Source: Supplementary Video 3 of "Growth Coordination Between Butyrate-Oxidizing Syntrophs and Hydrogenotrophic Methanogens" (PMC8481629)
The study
The authors grow butyrate-oxidizing bacteria together with hydrogen-consuming methanogens, and use batch cultures and microfluidic chips to study how the partners' growth and cell positions relate.

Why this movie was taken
It is the single-organism control for two chip experiments in which one partner was loaded first and the other second. Here Syntrophomonas wolfei (strain G311) was used for both loadings. After the first, the chip was tilted so that more cells went into the right-side well; it was then laid flat, the channel was washed, and S. wolfei was pumped in again (protocol: 200 µl per h for 2 h). The medium contains 10 mM butyrate, on which this species cannot grow alone. No methanogen is present. The two panels appear to be the left and right wells, which lie on opposite sides of a flow channel. Images are grey, with no fluorescent marker described. The printed clock runs from 01h:00min to 02h:01min, about 20 s per frame; its zero point is not stated. Scale bar 10 µm.

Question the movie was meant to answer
How do newly loaded cells of the same species distribute between the two wells over time?

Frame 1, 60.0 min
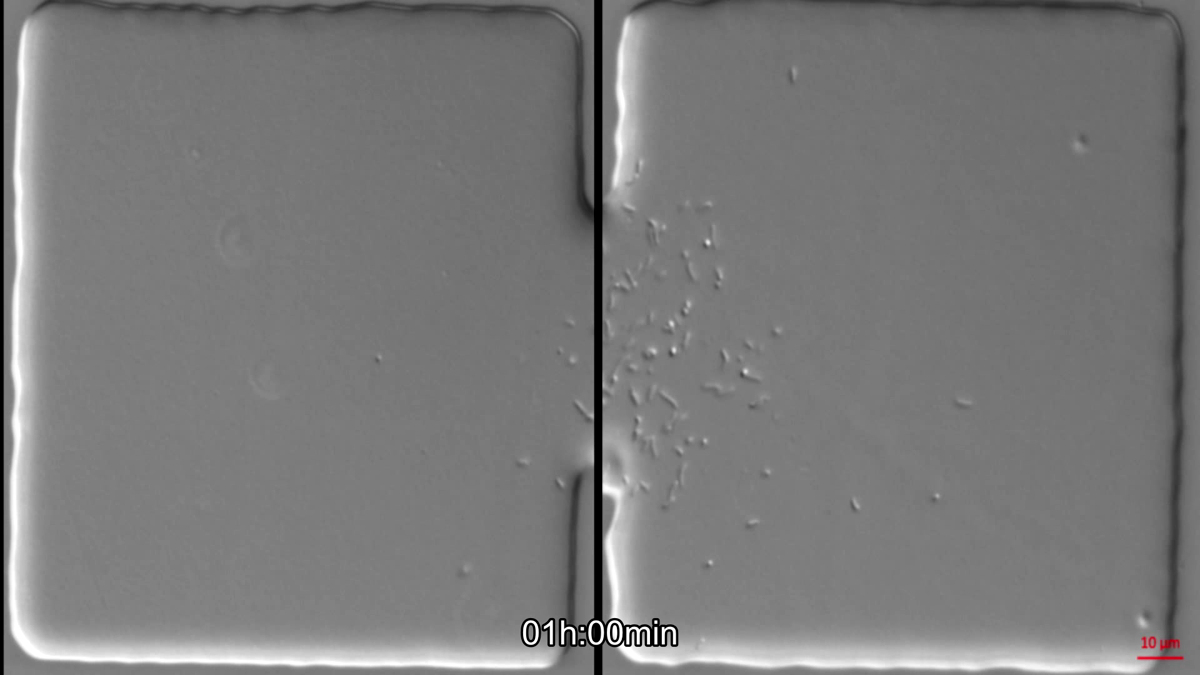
Syntrophomonas wolfei is an anaerobic, slightly curved rod that oxidizes butyrate to acetate and passes the electrons on as hydrogen or formate. That reaction yields energy only while a partner, normally a methanogen, keeps hydrogen very low. With no methanogen here, these cells should be nearly starved of energy, and even well-fed cocultures grow too slowly to matter within an hour. Changes in cell number should therefore mainly reflect arrival, settling, attachment or loss. The species has flagella and is described elsewhere as sluggishly motile, so swimming could contribute alongside flow, diffusion and gravity. The control asks whether cells already in a well bias where newcomers of their own kind end up, without a metabolic partner to attract them.

The population is already strongly uneven. Many dozens of rods, a few micrometres long, occupy the right well, mostly within about 30 µm of its mouth, with only a few scattered deeper. The left well holds a handful near its opening and is otherwise almost empty. This bias fits the tilted first loading, and the crowding at the mouth suggests entry from the channel with little transport inward. Unlabelled cells cannot be assigned to either loading, and one frame cannot show which are attached.

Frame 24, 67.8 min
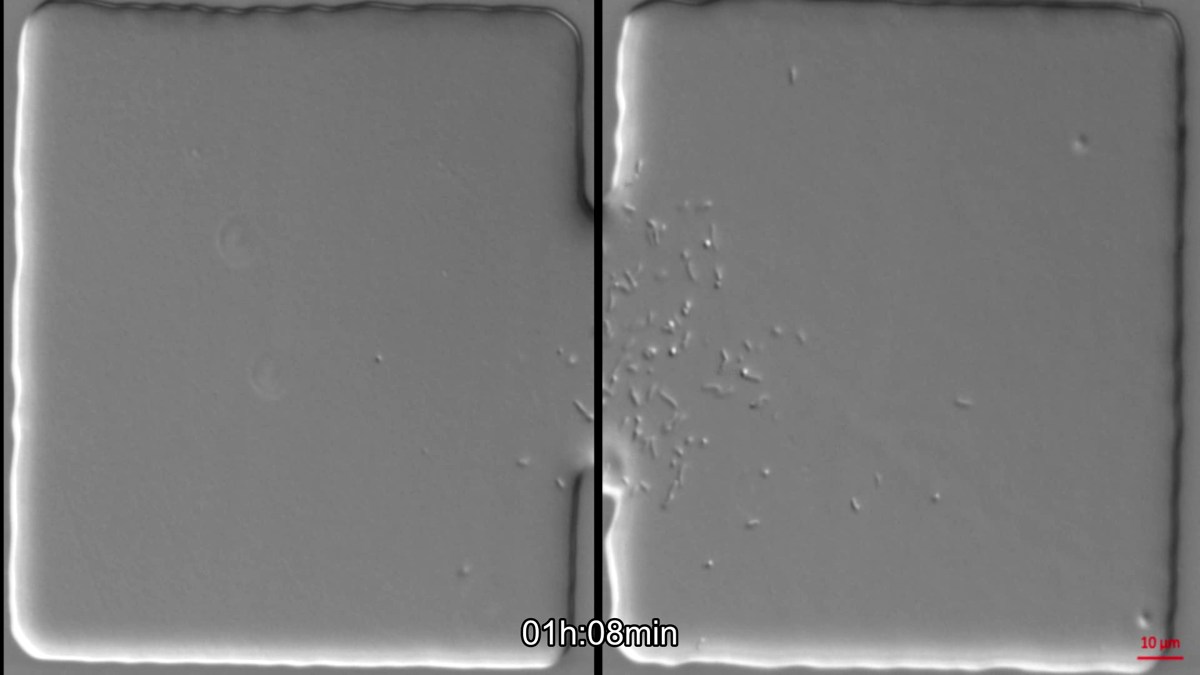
Most of the S. wolfei cells are held at the surface rather than suspended. Nearly every rod in the right-well crowd keeps its place and angle for almost 8 minutes, whereas free cells this size would typically diffuse many micrometres and turn. Adhesion to the glass or polymer probably holds them, and that alone needs no metabolism, which suits starved cells; it would also explain how the first-loading bias survived washing.

Against this fixed background, exchange is slow. Two newcomers appear in the right well. One comes to rest just past the inner edge of the crowd, about 42 µm from the mouth, and has held that spot for the last minute. The other is still loose: it leaves the crowd's edge at about 64 min and wanders between sightings to about 58 µm from the mouth. The left well loses one cell near its opening, either detached or out of focus. Arrival is likelier than division, given the short time and lack of a hydrogen consumer. Both newcomers travelled beyond the densest cells, so some transport inward does occur, by diffusion, residual flow or swimming. So few events cannot show a preference for the occupied well.

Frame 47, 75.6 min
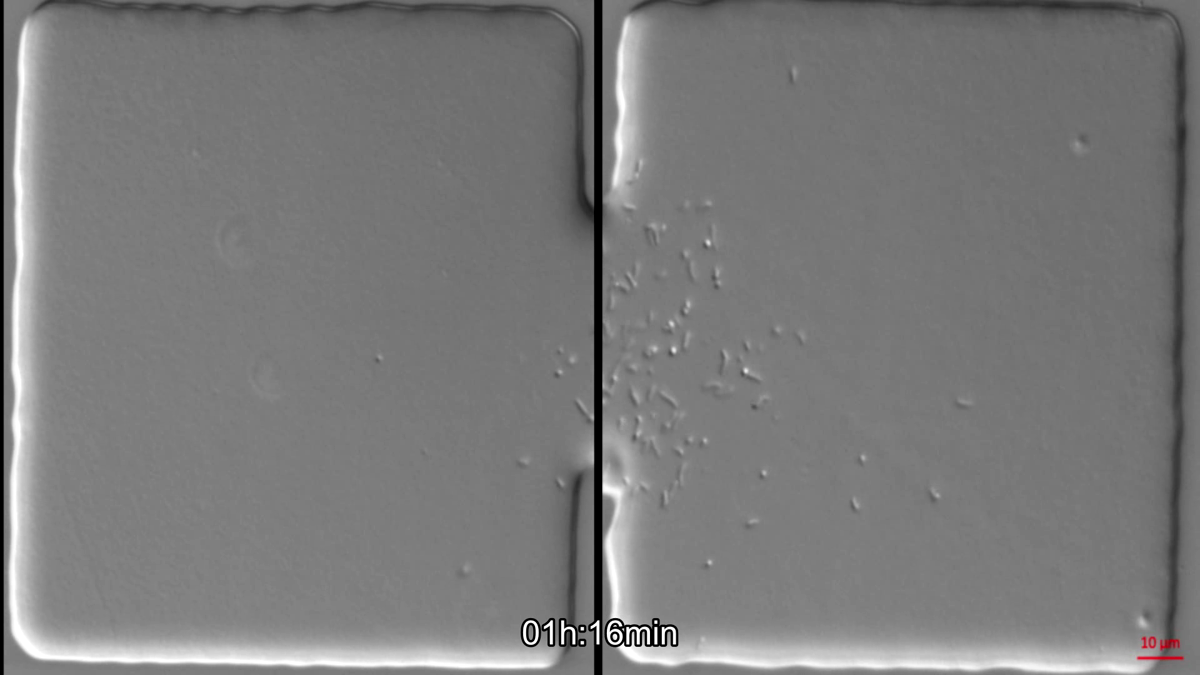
*Syntrophomonas wolfei* exists here as two populations: a stuck majority and a few cells still exploring. The crowd at the right-well mouth keeps its arrangement, with no sign of growth, while two loose cells beyond it find resting places.

The newcomer that was about 58 µm in moves deeper and by 69 min comes to rest beside a fixed, dot-like cell about 71 µm from the mouth. The two then stay together as a bent pair. Chance contact followed by sticking to the surface or to the neighbour would explain this; one pair cannot show that cells seek each other. A second rod leaves the crowd's lower inner edge at about 69 min, pauses beside another fixed cell, and stays near one spot about 55 µm from the mouth from 74 min. If this is one cell, it travels about 35 µm in 5 min. Brownian motion would typically carry a free rod this size 15-20 µm in that time, so weak inward flow or swimming probably helped, although one path is little evidence.

The left well gains one cell near its opening. With only a handful of events in both wells, no preference can be judged.

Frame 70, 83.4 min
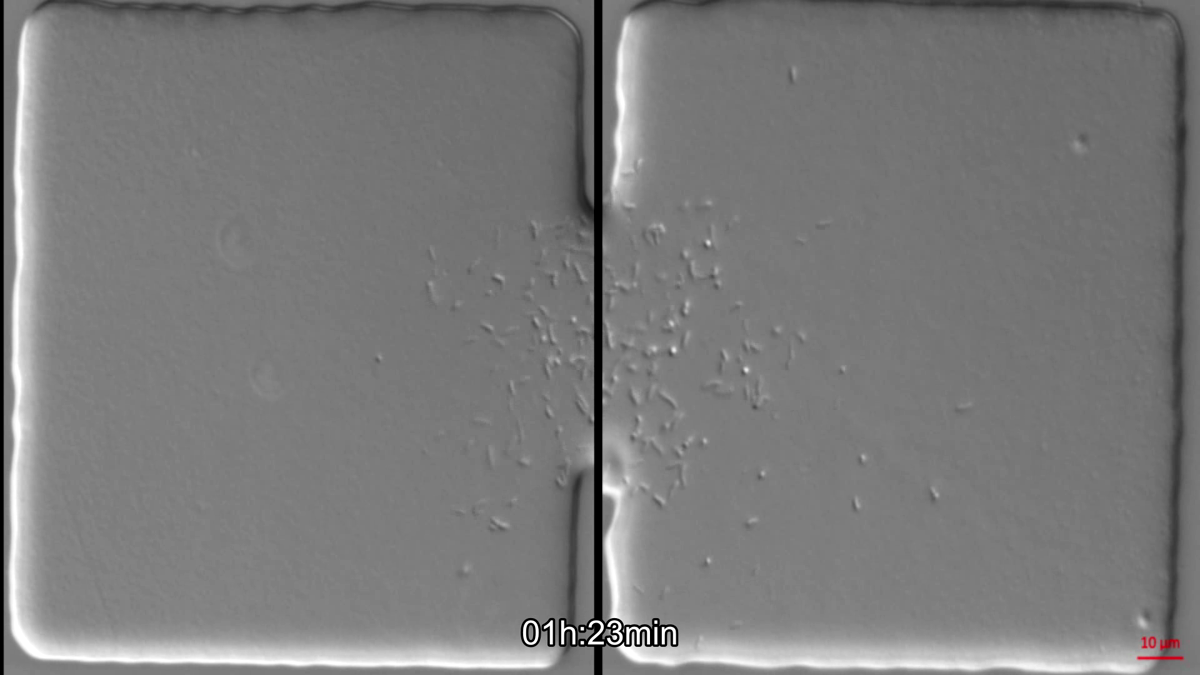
The second supply of *S. wolfei* is now probably reaching the wells, and newcomers enter mainly the emptier left one. Its population rises from under ten cells to 50 or more, gradually from about 77 min and steeply after 80 min. Division cannot produce this severalfold rise in minutes, so these cells came from the channel.

They fan inward to about 35 µm from the mouth. Many change place or angle between sightings, unlike the fixed right-well crowd, so most are probably still suspended or only loosely touching the surface. Diffusion from a dense source could carry the leading cells this far, though recirculating flow or sluggish swimming may help. The right well also gains about 20 cells, among and just beyond its crowd, fewer than the left even though some may be hidden by residents.

This burst shows no sign that residents draw their own kind in, but one delivery is weak evidence: uneven flow or a slight tilt could explain the leftward bias without cells avoiding one another.

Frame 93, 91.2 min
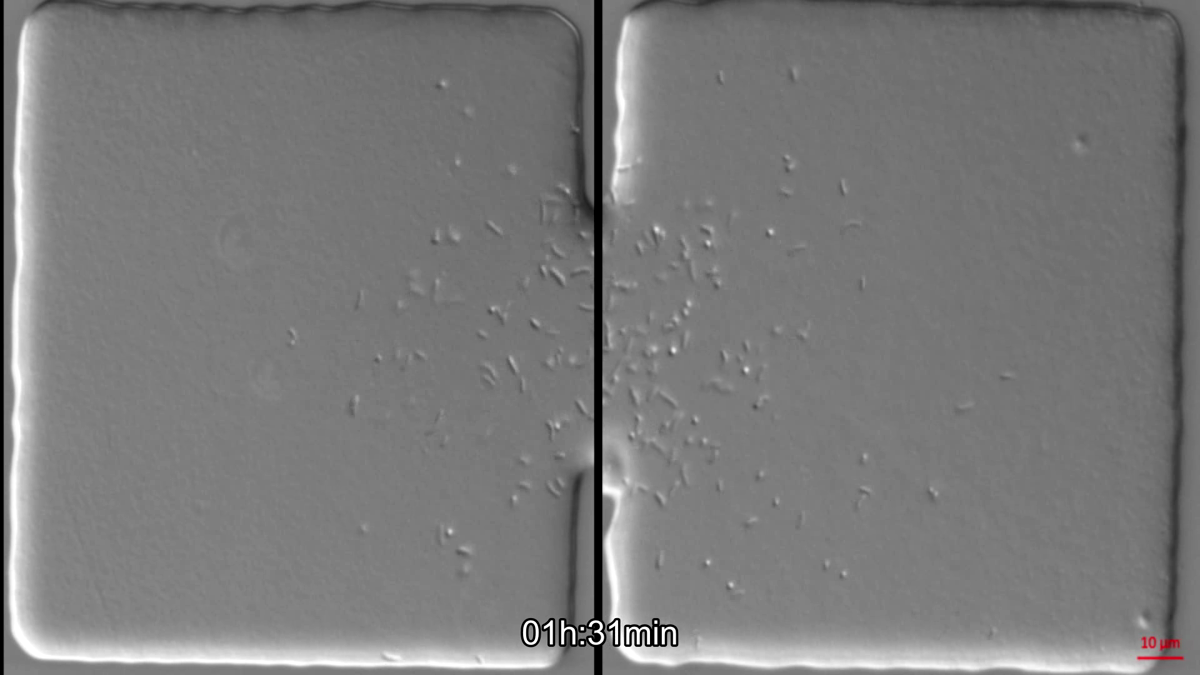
The *S. wolfei* newcomers in the left well are now spreading inward more than accumulating. Their leading edge moves gradually from about 35 to 55 µm from the mouth, with a stray near 70 µm, while the dense band at the entrance thins and partly refills. Cell number fluctuates without another steep rise, so entry is probably now roughly offset by spreading, return to the channel or drift out of focus.

Most of these cells change place and angle between sightings, and the slow scatter in many directions fits diffusion, perhaps helped by weak flow or swimming. A few rods hold their spots from about 86 to 87 min, which suggests that attachment is beginning.

In the right well, the attached crowd largely keeps its pattern, and perhaps a dozen or more cells appear beyond it, so residents do not block entry. The strong leftward bias of my last note may therefore have been mainly a burst of uneven delivery rather than a lasting preference.

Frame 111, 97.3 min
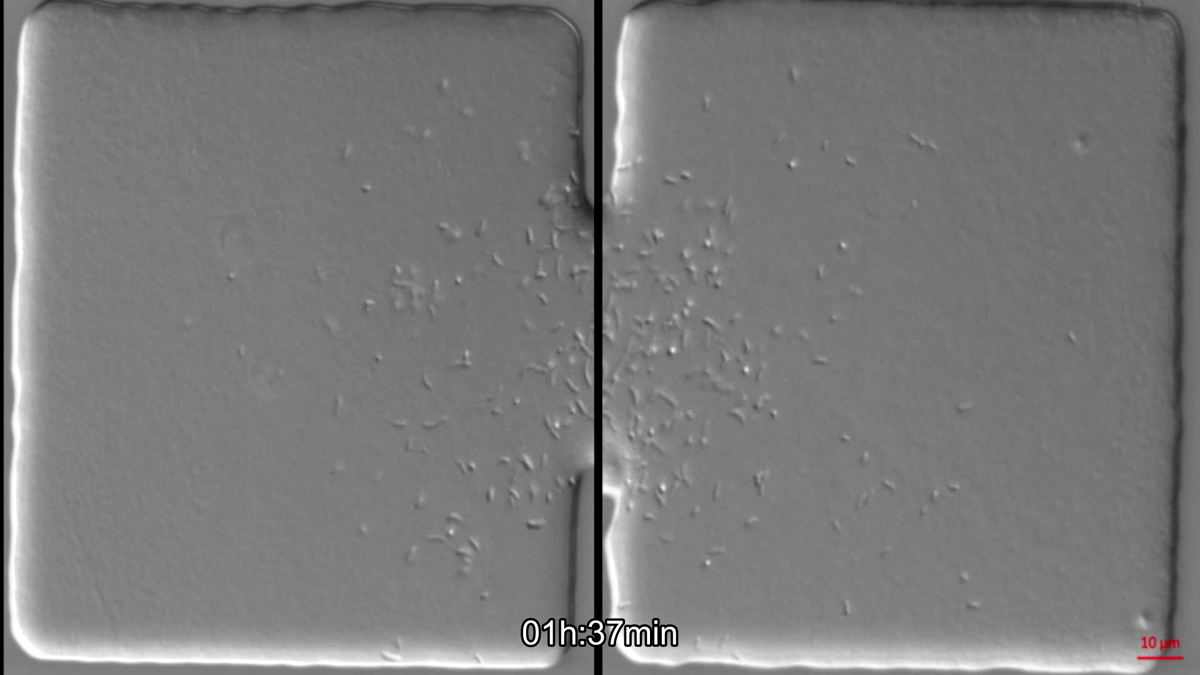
A fresh group of *S. wolfei* is entering both wells, so supply from the channel comes in pulses rather than as one wave. The left entrance thins until about 91-92 min, then refills from 94 to 97 min, especially beside its lower edge. Over the same minutes the right-well crowd becomes denser as newcomers appear among the residents, most of which keep their places. This more even entry supports my view that the earlier leftward burst reflected delivery rather than avoidance of occupied space.

Meanwhile the cells continue to scatter inward. A few faint ones now lie about 75-85 µm into the left well, and one is about 100 µm into the right. Most of the spread fits diffusion, but a free rod this size would typically diffuse only about 25-30 µm in the 20 min since the newcomers began to enter, so these leaders probably had help from weak inward flow or swimming.

Attachment in the left well is now well supported: some 15-20 cells that were absent at the start hold their spots while neighbours move or vanish. They probably came from the newcomers, though their origin is unlabelled.

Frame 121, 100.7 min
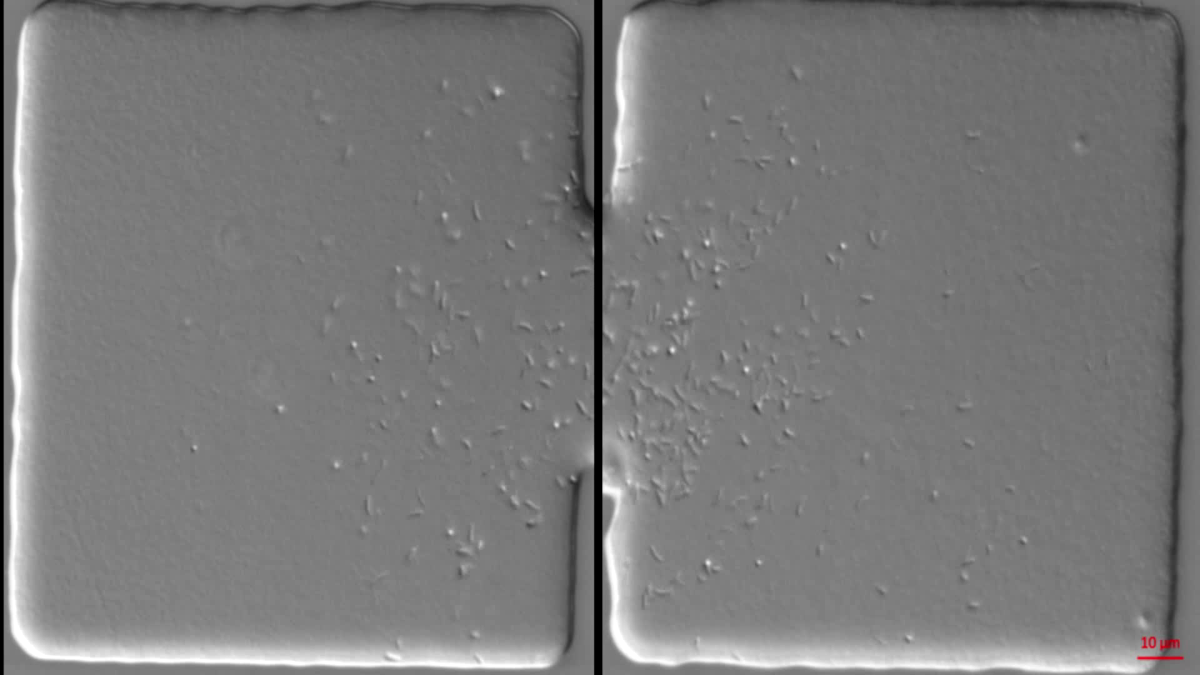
The *S. wolfei* pulse is still feeding the right well while it disperses. The cells visible there rise from about 100 to 145 in just over 3 min, and loose ones pack especially densely beside the lower shoulder of its entrance. The left well changes little in total. Most cells beside the lower edge of its entrance are gone within a minute, and a smaller group appears there by about 100 min and has thinned again by 100.7 min. Cells near the mouth are therefore probably exchanged between channel, well interior and other focal depths. The bias of delivery has thus swung from left to right, although the residents have not moved, which points to the supply flow more than to the residents.

In the right well, the dense zone widens from roughly 35 to 50 µm inward, and cells also reach both sides, including the corner behind the lower shoulder. That sideways spread is expected of diffusion, although a weak eddy could do the same. The right well remains the fuller one, so the second loading has reduced the original bias without reversing it.

Attachment continues to separate the population: a small cluster low in the left well and several scattered right-well cells hold their places while neighbours shift, so the anchored cells outlast each passing pulse.

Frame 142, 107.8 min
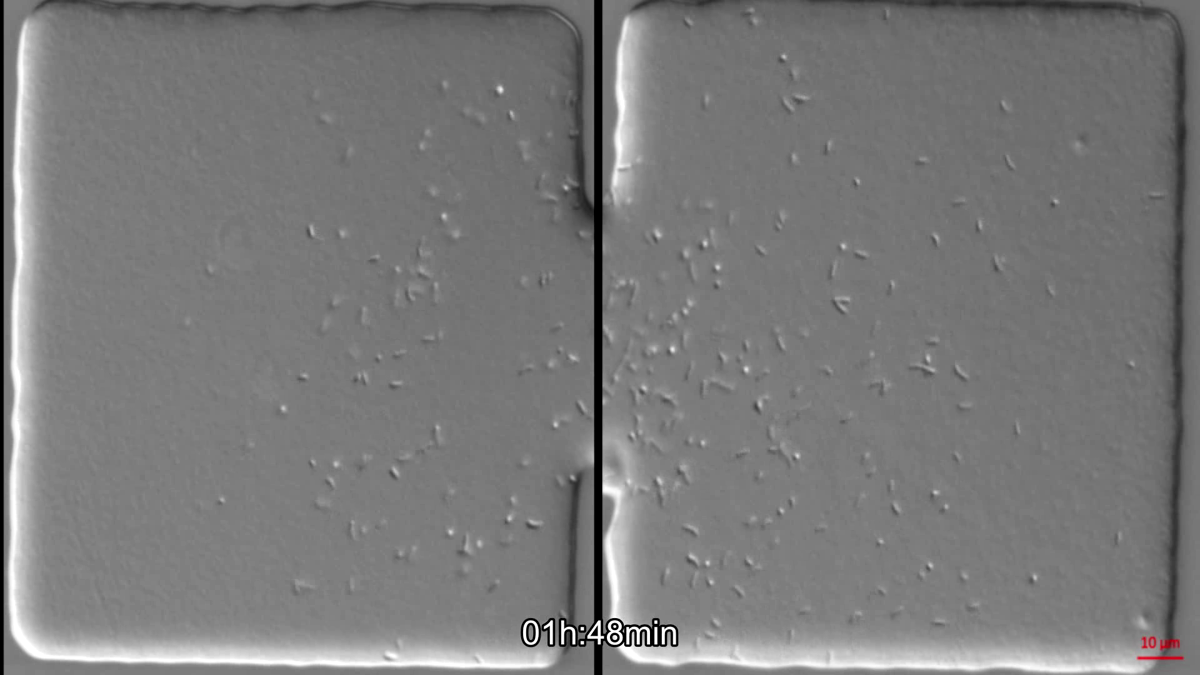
The *S. wolfei* newcomers in the right well are now thinning out near the mouth and spreading through the well's full depth. With no clear new influx, the loose cells crowded beside the lower shoulder move inward and sideways from about 102 min. By 107.8 min, isolated rods reach the far wall, over 100 µm in, and both side walls. What stays at the mouth is a sparser set holding the same spots, the anchored cells, so much of the earlier density there was passing traffic. A few newcomers do join: two rods come to rest at the crowd's lower inner edge at about 106-107 min and form a short chain.

The left well also empties near its opening, but most of its cells stay within about 65-70 µm, with a few strays deeper. Diffusion alone should spread both wells similarly, so the farther advance on the right hints at slow drift, from residual flow or a slight tilt, added to it; swimming remains possible. I therefore lean less on diffusion than before. The right well is still fuller, but this need not mean that its residents attract newcomers.

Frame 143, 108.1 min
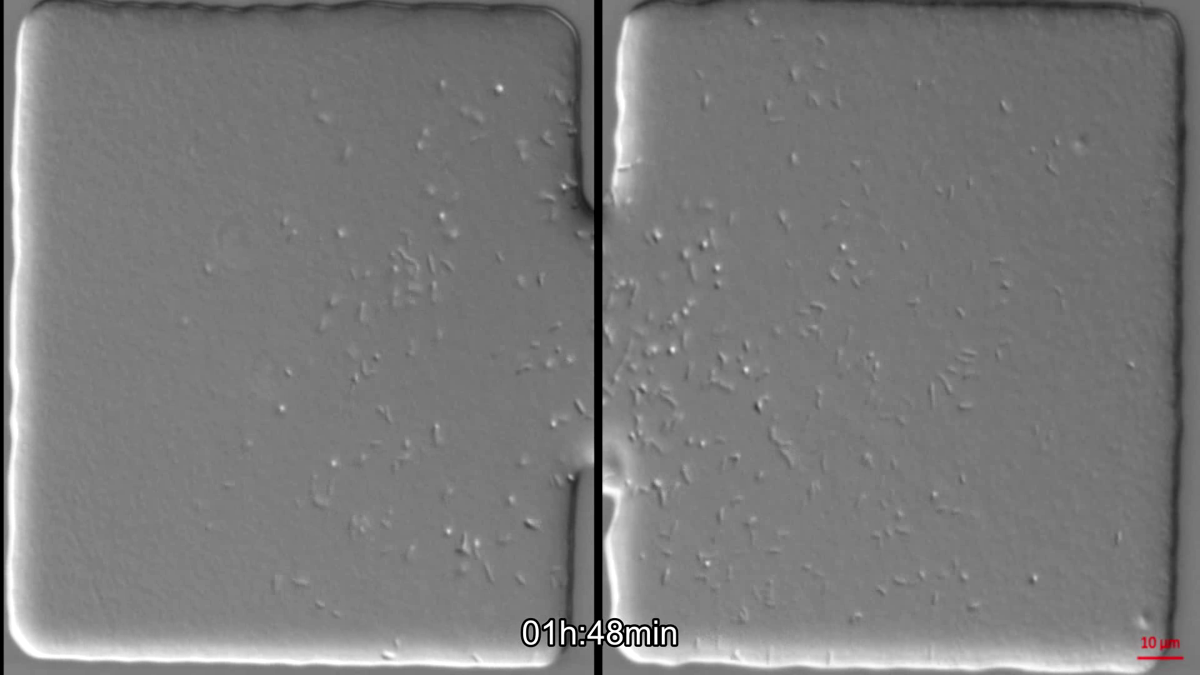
The *S. wolfei* populations are essentially unchanged over these 20 s, with no new influx, but the interval separates held cells from loose ones. Several bright, dot-like cells in the left well, probably rods held end-on, keep their exact places, as do much of the right-well mouth crowd and scattered rods deeper in. Many neighbours shift, turn or vanish. At the left well's leading edge, two rods have apparently moved about 3-5 µm inward, if they are the same cells. Brownian motion alone would typically move a rod this size that far, so neither swimming nor strong flow is needed.

At least two rods near the right well's far wall also stay put, so they are probably attached. Without a traced arrival, they are weaker evidence for the recent inward drift than my last note implied, although loose cells do lie deep there too.

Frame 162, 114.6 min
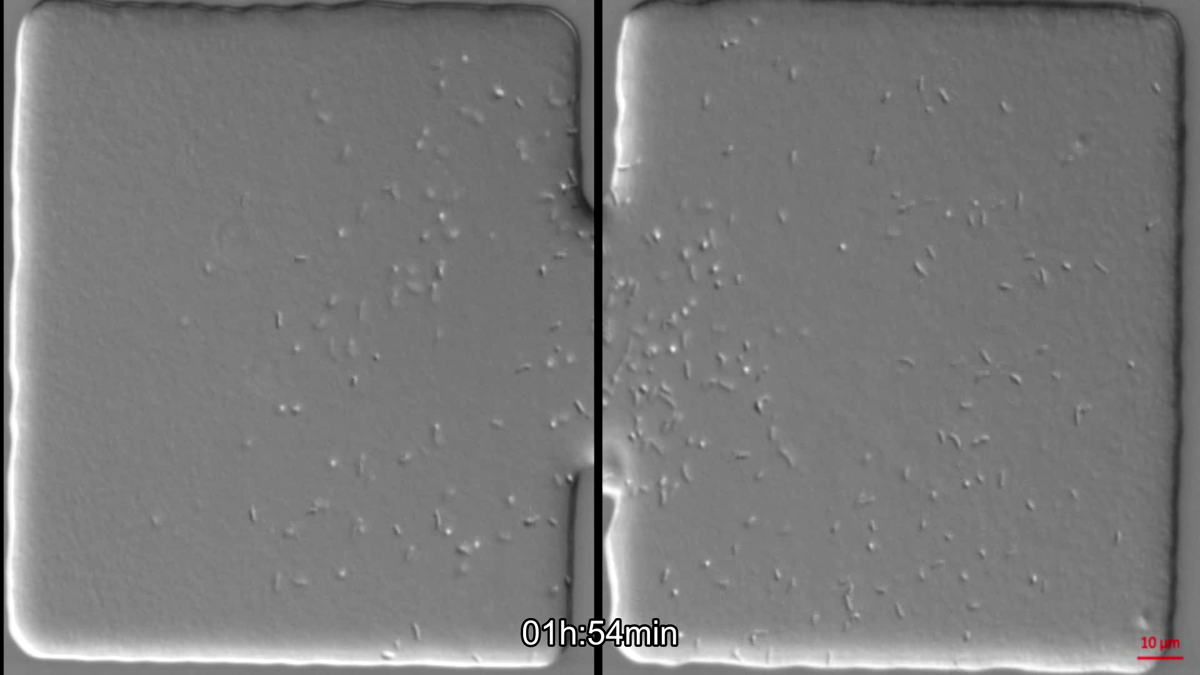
The loose *S. wolfei* cells in the right well are leaving the band just behind the attached crowd and are not being replaced, so the last pulse is clearing. This band thins most from about 110 to 112.5 min. By 114.6 min, a nearly cell-free gap separates the crowd, which ends about 40 µm in, from mobile rods mostly beyond 60 µm. The crowd hardly changes during these minutes, and the chain of newcomer rods at its inner edge stays, so some passing cells have joined it for good while most moved on. Compared with 60 min, about two-thirds of the original residents are still recognisable and roughly a fifth of the held cells here are new. This slow turnover gives little sign that residents recruit or clump with their own kind.

In the left well, the fixed dot-like cells also stay while loose neighbours disperse, and several rods reach about 70-75 µm.

Diffusion alone would tend to refill the gap, so slow inward drift now looks likelier than in my last note. Return of cells to a cleaner channel, or settling out of focus, could also help empty this band. Individual paths cannot be followed, so swimming remains possible.

